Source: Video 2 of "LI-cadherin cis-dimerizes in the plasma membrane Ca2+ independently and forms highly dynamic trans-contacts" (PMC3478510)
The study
The authors express fluorescently tagged LI-cadherin, a cell-cell adhesion protein with a very short cytoplasmic tail, in cultured cells, and examine its distribution, self-association and lateral mobility in the plasma membrane with and without extracellular calcium.

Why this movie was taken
It is part of the calcium-removal experiments. Living cells, most likely transiently transfected HEK293 (the file caption does not name the line), express LI-cadherin with YFP at its intracellular C terminus. Yellow shows where LI-YFP is. It is a single-channel, single-panel confocal recording at 37 °C (optical sections 0.8-1.4 µm). Calcium-containing buffer is exchanged for calcium-free buffer, and the calcium chelator EGTA is added to 2 mM at time zero; the frame of addition is not marked. No clock or scale bar is visible in the two frames checked, and the frame interval is not stated; the text suggests roughly 20 min in total. The match to Video 2 rests on file order and content; Video 1 shows the same kind of experiment.

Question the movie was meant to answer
Does removing extracellular calcium change the distribution of LI-YFP or the arrangement of the cells and their contacts, and if so, where and how fast?

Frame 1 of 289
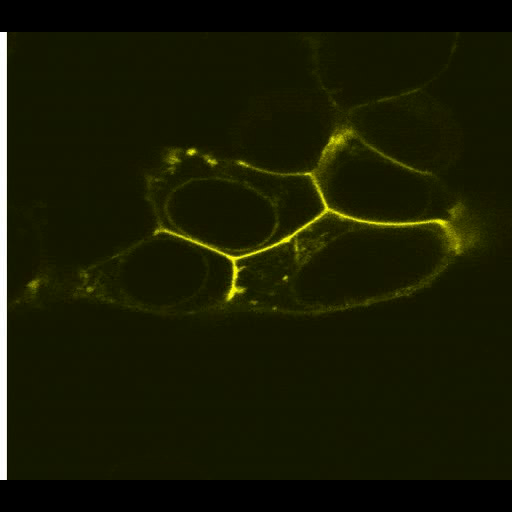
These cells are holding one another through LI-cadherin, which has collected where neighbouring membranes meet. LI-YFP forms continuous, nearly straight contact lines that join at sharp three-cell corners, while the outward-facing membrane of the lower cells is much fainter. Two apposed membranes alone would roughly double the signal; the bright contacts carry about three to six times the free-membrane signal, so the cadherin is probably trapped by binding across the contact. The broad, hazy patches at some contact ends are probably membrane cut obliquely.

The upper left cell also carries a row of bright LI-YFP patches along its outer edge, toward a barely labelled neighbour. They follow the cell outline, so they are probably cadherin clusters in the surface membrane or small contact spots, not vesicles. Finer dots in the cytoplasm are more likely transport or endocytic vesicles, and faint rims around the dark nuclei fit newly made protein in the nuclear envelope and ER. The weaker upper cells suggest uneven expression, as expected after transient transfection.

From other work, calcium between cadherin's extracellular repeats stiffens them for binding, and LI-cadherin-expressing cells aggregate only with calcium; its 20-residue tail has little or no similarity to the classical cadherin tail (PMC8427231). EGTA therefore tests whether extracellular binding keeps LI-YFP at contacts. The addition is unmarked, but these contacts are intact, so this frame serves as the adherent starting state.

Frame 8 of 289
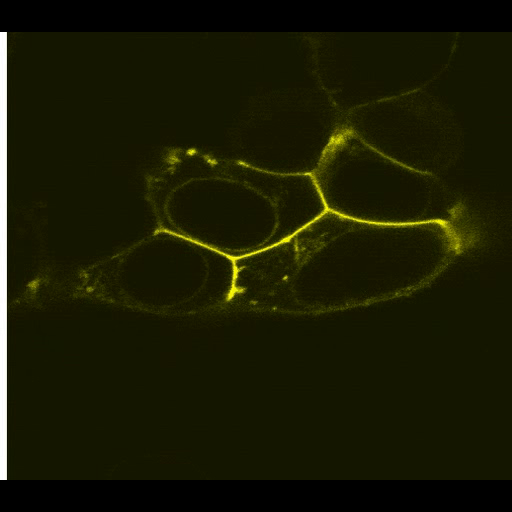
The cells and their LI-cadherin contacts appear unchanged, but this says nothing yet about their stability: playback is still showing the same scan as frame 1, down to its fine grain. The sharp contact lines, three-cell corners and faint outward-facing membrane are therefore the starting state seen again.

For the same reason, the unmoving cytoplasmic dots and the short spurs on the contact between the two lower cells cannot be called tethered or static. The spurs are probably small membrane folds beside the contact, and the finer dots may still be vesicles, but only a new scan can test either. EGTA may or may not already be present.

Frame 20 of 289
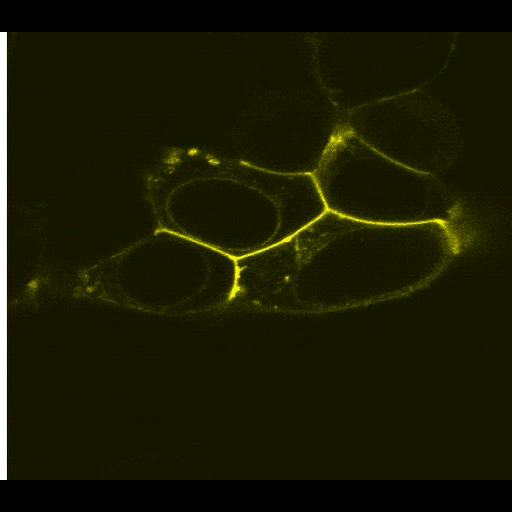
The cells remain joined, and LI-cadherin still sits in unbroken contact lines, now over two fresh scans (from frames 10 and 20). LI-YFP at the contacts and on the outward-facing membrane stays within a few percent of its starting level, no gap opens at the three-cell corners, and the patches along the upper left cell's outer edge keep their brightness. There is therefore no sign that cadherin is leaving the contacts.

Small sideways shifts of corners, patches and nuclei are best not read as cell tension. They run only along one axis, differ between levels of the cell group and are no larger than scan-line jitter would give, whereas real creep should also show in the other direction.

In the lower right cell, the larger punctum beside the nucleus and those near the underside keep their places, so they are fairly steady over this interval. Whether calcium has already been removed remains unknown, so this stability cannot be read as resistance to EGTA.

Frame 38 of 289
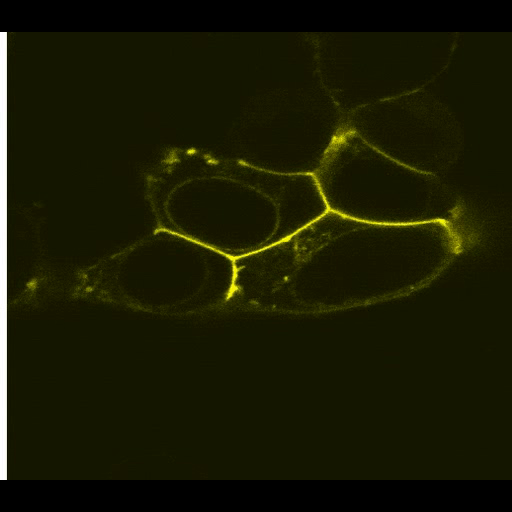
LI-cadherin still holds the cells together, and neither the contacts nor the arrangement has changed. LI-YFP is continuous along every bright contact, its amount there and on the outward-facing membrane is the same as at the start to within a few percent, and the three-cell corners stay closed.

The contact between the central corner and the right-hand corner looks a few percent longer in the scan that begins at frame 30, but its ends moved only sideways, and structures at other levels moved by different amounts. Scan jitter explains this better than cells pulling on the contact, so it gives no evidence for stretching or early contraction.

The short contact between the two lower cells keeps its upper spur. The hooked fold at its base has merged into a broader, triangular foot since the first scan, a small membrane rearrangement that leaves the bonded line intact. If EGTA is already present, it has not yet visibly loosened LI-cadherin.

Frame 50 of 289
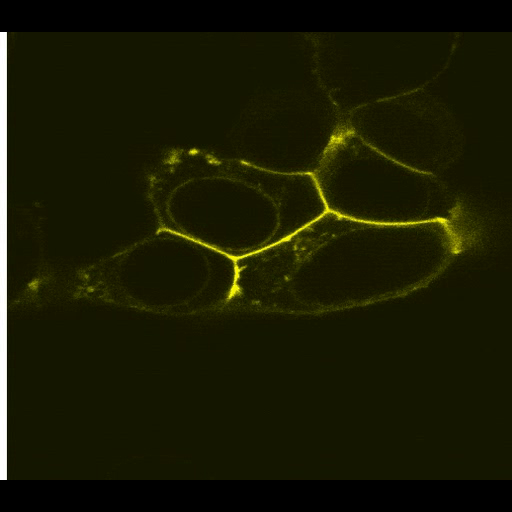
The cells are still tightly joined, and LI-cadherin remains in its contacts at an unchanged level. The contact between the central and right-hand corners is back to its usual length. As that change was again only sideways, it is scan jitter and not tension relaxing. No corner has opened and the outward-facing membrane has not gained LI-YFP, so bond release remains undetected.

Inside the lower right cell, the fine puncta beside the nucleus have changed their pattern, and a punctum near the free edge has dimmed by more than half since frame 38. Some of these are therefore probably mobile vesicles, although puncta leaving the thin optical section would look similar. The bright patches along the upper left cell's outer edge keep their places, as surface clusters would. The contrast suggests steady traffic of LI-YFP inside the cells while the adhesive pool stays put.

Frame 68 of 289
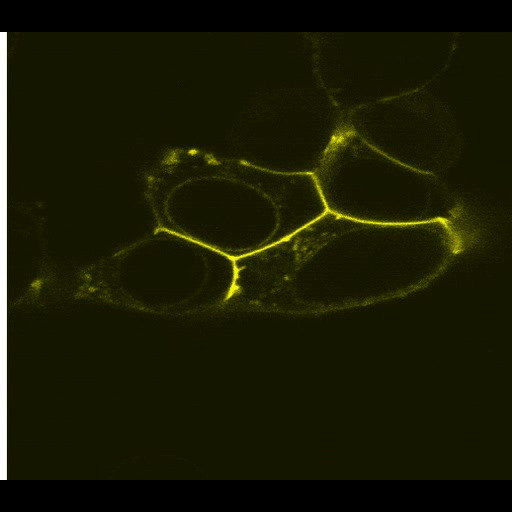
The cells keep their shape and LI-cadherin keeps them joined. LI-YFP at the contacts and on the outward-facing membrane is still at its starting level, and no corner opens. The small opposing sideways movements of the corners, the upper left nucleus and the separate cell at the far left change from scan to scan and hardly appear in the other direction, so they do not show tension or spreading.

The slow changes are in membrane detail and vesicles. The foot of the short contact between the two lower cells is blunter and more knobbly than the hook seen at the start, with the line above it unbroken, which is probably folded membrane rearranging. In the lower right cell, the punctum beside the nucleus has lost about two-fifths of its brightness since the first scans, as a vesicle would if it drifted out of the section or broke up. Neither change reaches the contacts themselves, so cadherin release is still not evident.

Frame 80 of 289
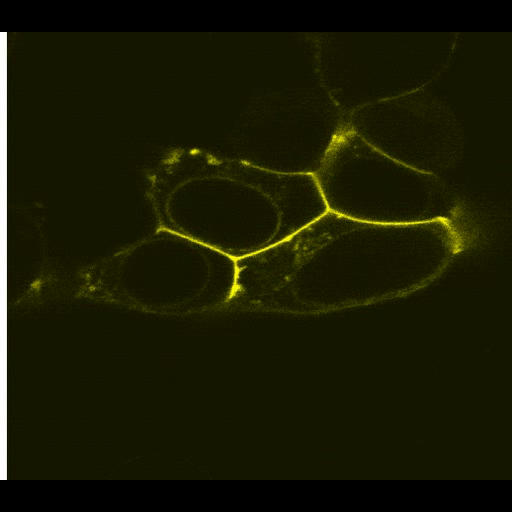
The cells are still held together by LI-cadherin, and neither their contacts nor their arrangement has changed. LI-YFP runs unbroken along the contact lines and through the three-cell corners, at the same level as in the first scan. The short contact between the two lower cells keeps its slight bend, spur and knobbly foot. The outward-facing membrane shows no gain in LI-YFP, as escaping cadherin would produce, and the patches on the upper left cell's outer edge stay compact.

The steadiness across these scans also shows that bleaching is slight, so a later loss of signal at the contacts could not easily be put down to it.

Inside the lower right cell, the fine puncta beside the nucleus change again while the contacts hold still, probably vesicles moving or crossing the optical section. The unmarked EGTA addition leaves open whether calcium is still present or is already gone without effect.

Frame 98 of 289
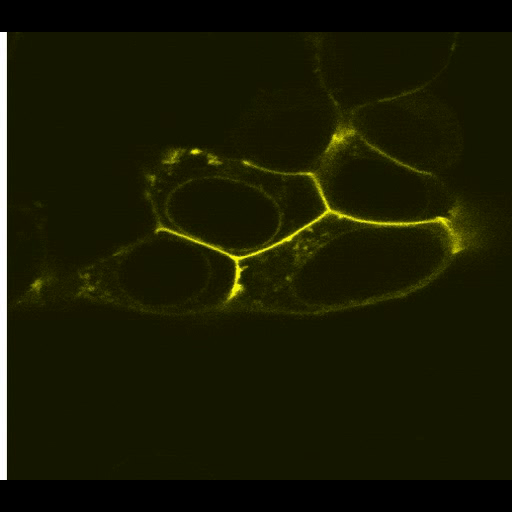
LI-cadherin is still holding these cells together, and its distribution has not shifted. LI-YFP runs unbroken along the contacts and through the three-cell corners, its amount there remains within 1-2% of the start, and the free lower membrane gains no signal. Cadherin escaping from contacts should make that membrane brighter.

The bright contact between the upper left and lower left cells still ends in a sharp hook where the two cells' free membranes part, which marks how far the bonded zone reaches. Its apparent small lengthening is again only sideways and within scan jitter. The short contact between the two lower cells keeps its spur and foot.

The patches along the upper left cell's outer edge keep their arrangement and brightness, so these presumed surface clusters are as stable as the contacts. The punctum beside the lower right nucleus is at its dimmest so far, which argues against any bulk uptake of LI-YFP.

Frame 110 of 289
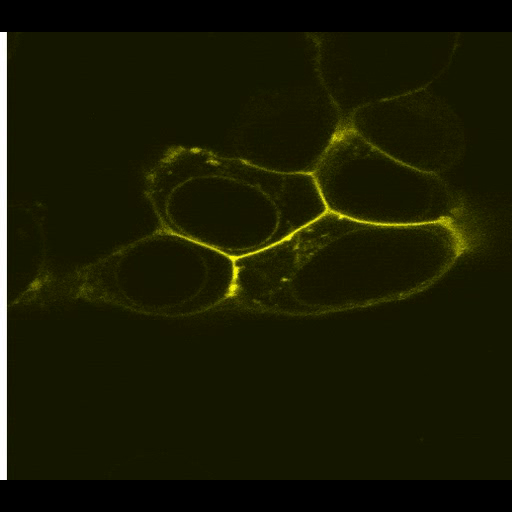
LI-cadherin has begun to let go at the margins of its contacts, from the scan at frame 100. The bright hooked outer end of the contact between the upper left and lower left cells is replaced by a soft fork where the two free membranes part, and the bright zone now stops more than a tenth of the contact's length farther in. The foot of the short contact between the two lower cells also draws in, and the lower left cell's underside curves up toward it, as a cell rounding up would.

LI-YFP starts to even out over the surface at the same time. Contacts lose about 5%, the patches on the upper left cell's outer edge lose up to a third and blur into a continuous outline, and the free membrane of the lower left cell becomes clearer. Loss from both clusters and contact ends together fits calcium-dependent bonds releasing, with freed cadherin diffusing in the membrane. A focal shift alone would be unlikely to affect all these sites in that way.

The three-cell corners and contact cores remain closed. One punctum beside the lower right nucleus brightens, too little to indicate bulk internalization.

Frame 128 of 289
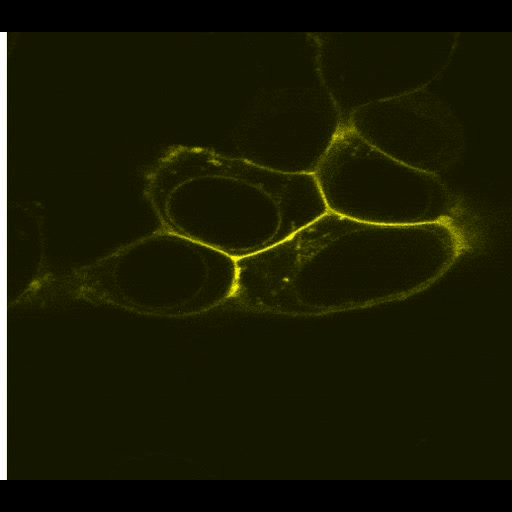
LI-cadherin continues to leave the contacts, although the cells stay joined. LI-YFP at the contacts is now about a tenth below its starting level, most strongly between the upper left and lower left cells, while the free outlines of the lower cells and the upper left cell have gained about as much on average. The faint nuclear rims do not brighten, so this is a shift within the surface membrane and not a general brightening.

The outer edge of the upper left cell is now an almost continuous line, its patches having lost about a third of their signal or more. One of them lies just inside the outline, a distinct body under the membrane.

The foot of the short contact between the two lower cells changes from a knob to an even band, and the contact has become slightly wider and dimmer as well as a little shorter. Membrane folds flattening could contribute, but with neighbouring contacts dimming too, loosening of the bonded zone is the more likely reading.

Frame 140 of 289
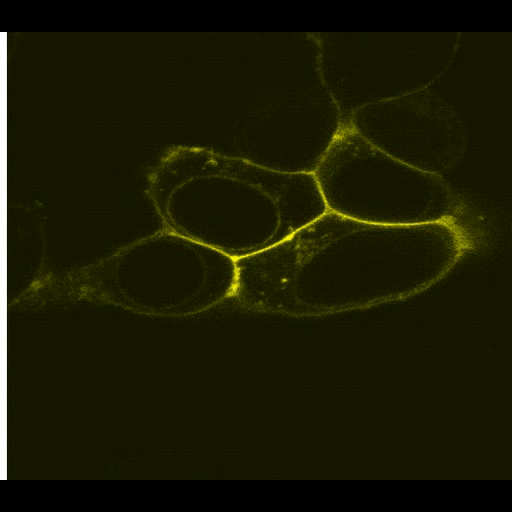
LI-cadherin keeps spreading out of the contacts into the free membrane. Contact signal has fallen to about 86% of its starting level and free outlines have risen by about a seventh on average, while the three-cell corners stay closed. The bright zone between the upper left and lower left cells now ends at a clear fork of two thin membranes, well inside its original hooked end. Loosening thus lowers the density of bonds along the contacts while their ends retreat.

The short contact between the two lower cells is dimmer and softer-edged, and its upper spur has blurred into it. On the contact between the upper left and lower right cells, by contrast, a short spur and thickening persist.

In the upper left cell, the LI-YFP body under the outer membrane becomes curled, probably an endosome or infolded membrane changing form. Faint puncta appear near the lower right cell's underside, and one lies just beyond its outer end, perhaps a protrusion tip or shed fragment. These are few beside the loss from contacts, so lateral spread appears to be the main route.

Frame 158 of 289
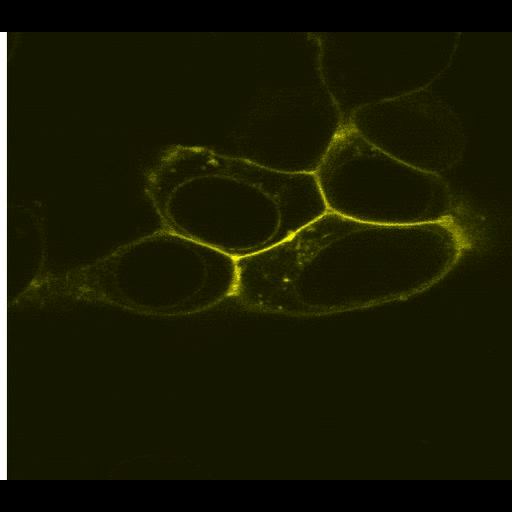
LI-cadherin is still draining from the contacts, without the cells parting. LI-YFP at the contacts is near 85% of its starting level and free membrane remains about 13% above it, while the lines stay unbroken and the three-cell corners closed.

The short contact between the two lower cells is changing most. It has lost its tapered foot and become a blunt, slightly ragged band, nearly half as wide again as at the start and clearly dimmer along its length. The two membranes may be easing apart slightly or tilting, with the cadherin spread over a wider zone.

One site goes the other way: on the contact between the upper left and lower right cells, the small spur is drawn into a compact knob that gains LI-YFP while the line around it dims. Cadherin may be collecting there, or a fold may be rolling up membrane.

Inside the upper left cell, the curled body becomes compact, with smaller puncta nearby, and two puncta sharpen near the lower right cell's underside. Some local uptake is possible, but vesicles entering the section would look the same.

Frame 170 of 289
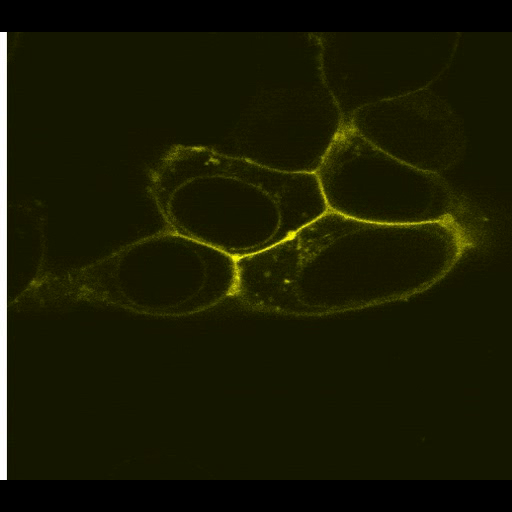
The redistribution of LI-cadherin is slowing but not reversed. Contacts fall to about 82-84% of their starting LI-YFP and free outlines reach about 117%, with the upper left cell's outer side and the lower left cell's outline now evenly labelled. The cells nevertheless remain side by side, so lower bond density has not yet cost them their contacts.

The short contact between the two lower cells keeps a similar length but is still widening and dimming. The knob on the contact between the upper left and lower right cells becomes rounder and is now about a quarter brighter than that spot was at the start. As the contact around it dims, it is probably a cadherin-rich cluster or a fold holding extra membrane, since a bond-release site should thin or split.

The upper left cell's contact with the lower left cell keeps its forked outer end, fitting slight rounding of both cells. Inside the lower right cell, one faint punctum becomes clearer while others near the underside blur, as vesicles moving or crossing the section would; no steady accumulation is evident.

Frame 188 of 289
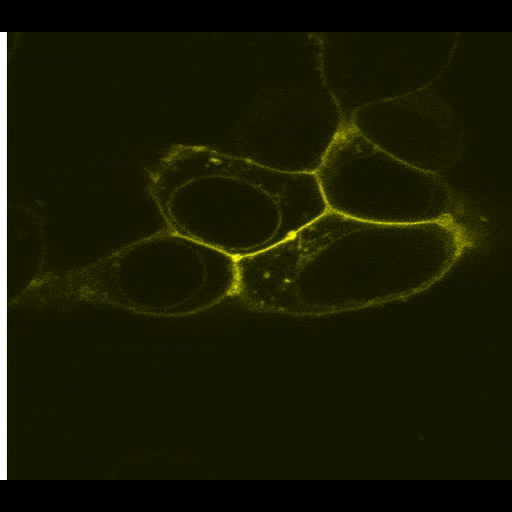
LI-cadherin is now spread more evenly over the cell surfaces than at the start: contacts hold about four-fifths of their original LI-YFP, while free outlines are nearly a fifth brighter. The bright contacts still run unbroken and their corners stay closed, so adhesion has weakened in density without the cells separating. The knob between the upper left and lower right cells persists without further growth.

The short contact between the two lower cells has widened to nearly twice its starting width and its peak has dropped by about a third, with length almost unchanged. That is what two membranes easing apart or folding would give; a tilt of the interface is also possible.

At the outer end of the contact between the upper right and lower right cells, the bright bend has become a rounded swelling with a speckled, slightly darker middle, perhaps a fold or the first sign of the membranes parting there.

A blurred punctum in the lower right cell sharpens beside its steadier neighbour, and the upper left cell's internal body becomes smoother and elongated, as endosomes moving or changing shape might.

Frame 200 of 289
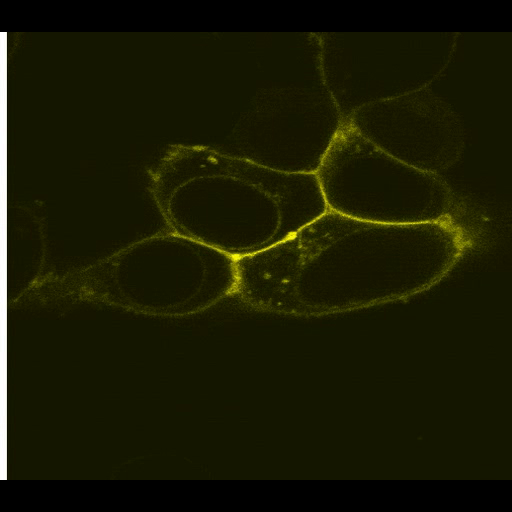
The cells remain joined while their outer edges begin to fold. At the outer end of the contact between the upper right and lower right cells, the swelling becomes a small ring of LI-YFP around a darker centre, and the lower right cell's outer end beyond it starts to crinkle. The ring may be a pocket opening between the two membranes as peripheral bonds release, or a fold cut across. Fine spikes also become clearer along the upper left cell's outer side, as a rounding cell with spare membrane would show.

LI-YFP at the contacts is levelling off near 80% of its starting amount, and free membrane stands about a fifth higher, so most of the releasable cadherin has probably already moved.

The short contact between the two lower cells keeps its length but is wide, soft and still dimming, and the knob on the neighbouring contact persists without splitting.

In the upper left cell, the internal body becomes compact and tilted, as an endosome turning would. The pair of puncta in the lower right cell persists without general accumulation, arguing against bulk LI-YFP uptake.

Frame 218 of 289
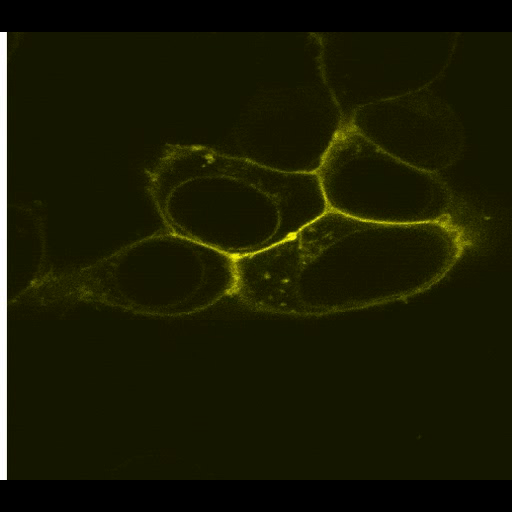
LI-cadherin's redistribution has almost reached a plateau: contacts hold about 80% and free membrane about 120% of their starting LI-YFP, little changed since frame 200. The cells remain bound, with three-cell corners closed, so enough adhesion or membrane apposition persists to keep them together.

The outer end of the contact between the upper right and lower right cells still shows its ring around a dark centre, now clearer, and the lower right cell's outer end is bending into a zigzag. Membrane that was stretched flat against a neighbour or the substrate may be buckling as the cell rounds. The short contact between the two lower cells is hazier toward its foot, but no shorter.

From frame 210, the upper left cell's compact body becomes a looser cluster of small puncta, as an endosome might if it split or turned. Extra puncta also appear in the lower right cell between its steady pair and its underside. Local LI-YFP uptake is possible, since contacts have lost signal, but free membrane has gained it, so spread along the surface remains the better-supported route.

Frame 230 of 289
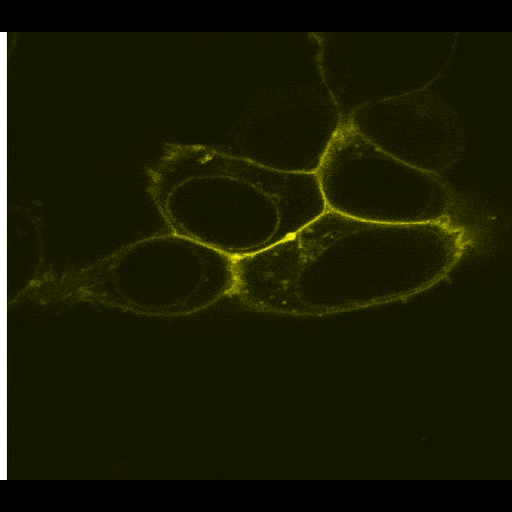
The cells remain bound, but their margins keep loosening and folding. At the lower right cell's outer end, a zigzag ridge is now distinct and a short spike begins to project from the underside nearby, probably ruffles or retraction fibres as the cell rounds. The ring at the adjoining contact end persists around its dark centre.

The short contact between the two lower cells has widened further, to about twice its original width, and its line is breaking up into a diffuse band from the foot upward. It keeps its length and its upper corner stays closed, so this looks like membranes easing apart or folding while still held near the corner. Contact and free-membrane levels of LI-YFP are otherwise near their plateau.

In the lower right cell, the left punctum fades to a smudge by frame 220 and its partner by frame 230, so these puncta are not accumulating; vesicles moving through the thin section explain this best. In the upper left cell, the cluster becomes a compact hooked body again, which makes a permanent endosome split unlikely. A separate punctum near this cell's outer side appears, then is gone by frame 230.

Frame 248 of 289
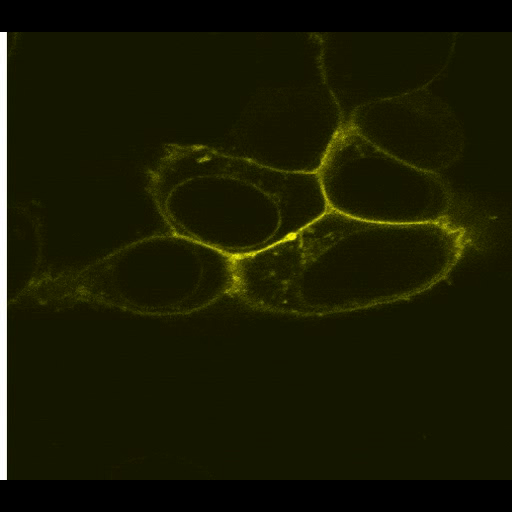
The cells remain bound, and the main change is still at the short contact between the two lower cells. In the scan from frame 240 it is a broad, hazy band around a brighter patch, two to three times as wide as at the start, with less than half of its original peak LI-YFP. It is no shorter than before and its upper corner stays closed. Because the band has widened gradually since about frame 120 while neighbouring contacts dimmed, membranes easing apart with folds or tethers between them is likely. A tilt of the interface could add to it.

Elsewhere the redistribution holds at its plateau: contacts near four-fifths and free membrane nearly a quarter above the starting LI-YFP. The longer contacts remain narrow lines, so loosening is uneven.

The lower right cell's zigzag ridge and the spike on its underside persist, so they are lasting folds or protrusions and not a flicker. The upper left cell's hooked body turns into a smoother, elongated pair of patches, again fitting grouped endosomes that turn or regroup. Puncta in the lower right cell persist without accumulating.

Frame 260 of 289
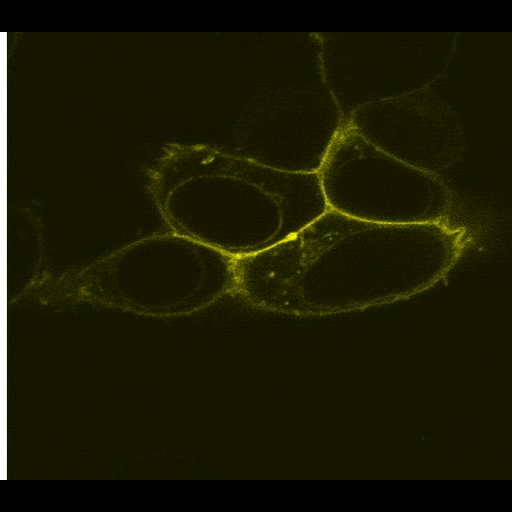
The cells remain bound through LI-cadherin, while the short contact between the two lower cells loses the last of its line-like form. Its brighter patch spreads into a hazy, mesh-like band about three times the original width, still with a closed upper corner. Gradual release along this contact, leaving folded or tethered membranes, is the likelier reading, though an oblique section could exaggerate it.

The outer edges stay folded. The lower right cell's zigzag ridge and the spike below it, already present before this interval, are sharper, and fine spikes line the upper left cell's outer side. These are probably ruffles or retraction fibres of rounding cells, although the nuclei and the cell group keep their positions. Contact and free-membrane LI-YFP hold near their plateau levels.

Inside the lower right cell, one punctum brightens clearly by frame 260 as its neighbour fades, and the upper left cell's paired patches become a curled body again. This rearrangement still fits endosomes moving or turning through the section, without net LI-YFP uptake.

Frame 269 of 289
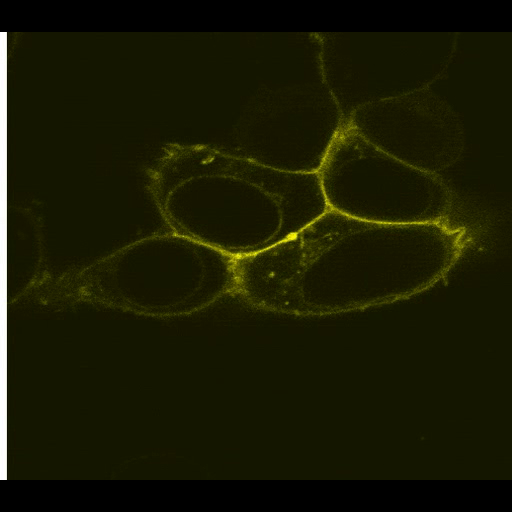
The cells did not visibly change, and this tells us nothing new about their contacts, because playback is still showing the scan that began at frame 260, down to its fine grain. Each scan is held for about ten frames.

The state on view is therefore that of frame 260. The cells are still side by side with closed corners, the longer contacts are dimmer than at the start but unbroken, the short contact is a hazy mesh, and the free outlines are evenly labelled. The folded outer ridge and spikes are present, and the puncta in the lower right cell and the curled body in the upper left cell hold their places only because no new image has been taken.

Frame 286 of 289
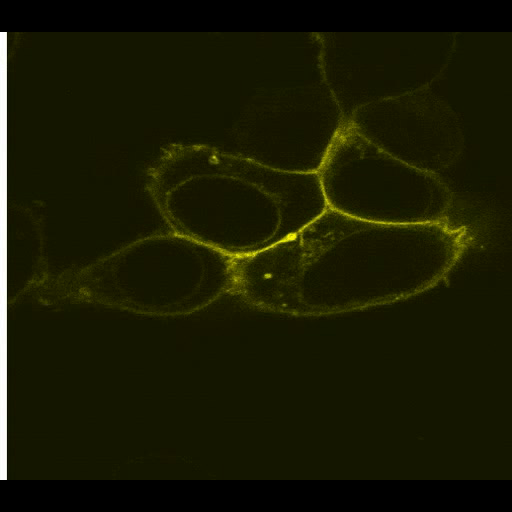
The cells are still together near the movie's end, with LI-cadherin more evenly spread than at the start. LI-YFP on the longer contacts is down by roughly a fifth to a third, but runs unbroken through closed three-cell corners, and free outlines remain about a fifth brighter. The knob between the upper left and lower right cells persists. The short contact between the two lower cells is no longer a line but a wide, faint mesh with about two-fifths of its original peak signal, so the bonded zone there has probably loosened without the cells moving apart.

Inside the upper left cell, the curled body becomes a small ring around a dark centre from frame 280. That fits an endosome with LI-YFP in its limiting membrane, though a cupped surface fold could look the same. One lower right punctum grows brighter and more compact without others accumulating, so general uptake remains unsupported.

Survival of the contacts may reflect cadherin confined between closely apposed membranes, other adhesion, or attachment to the substrate. In L cells with N-cadherin, chelating calcium likewise lowers junction fluorescence (PMC3847041).

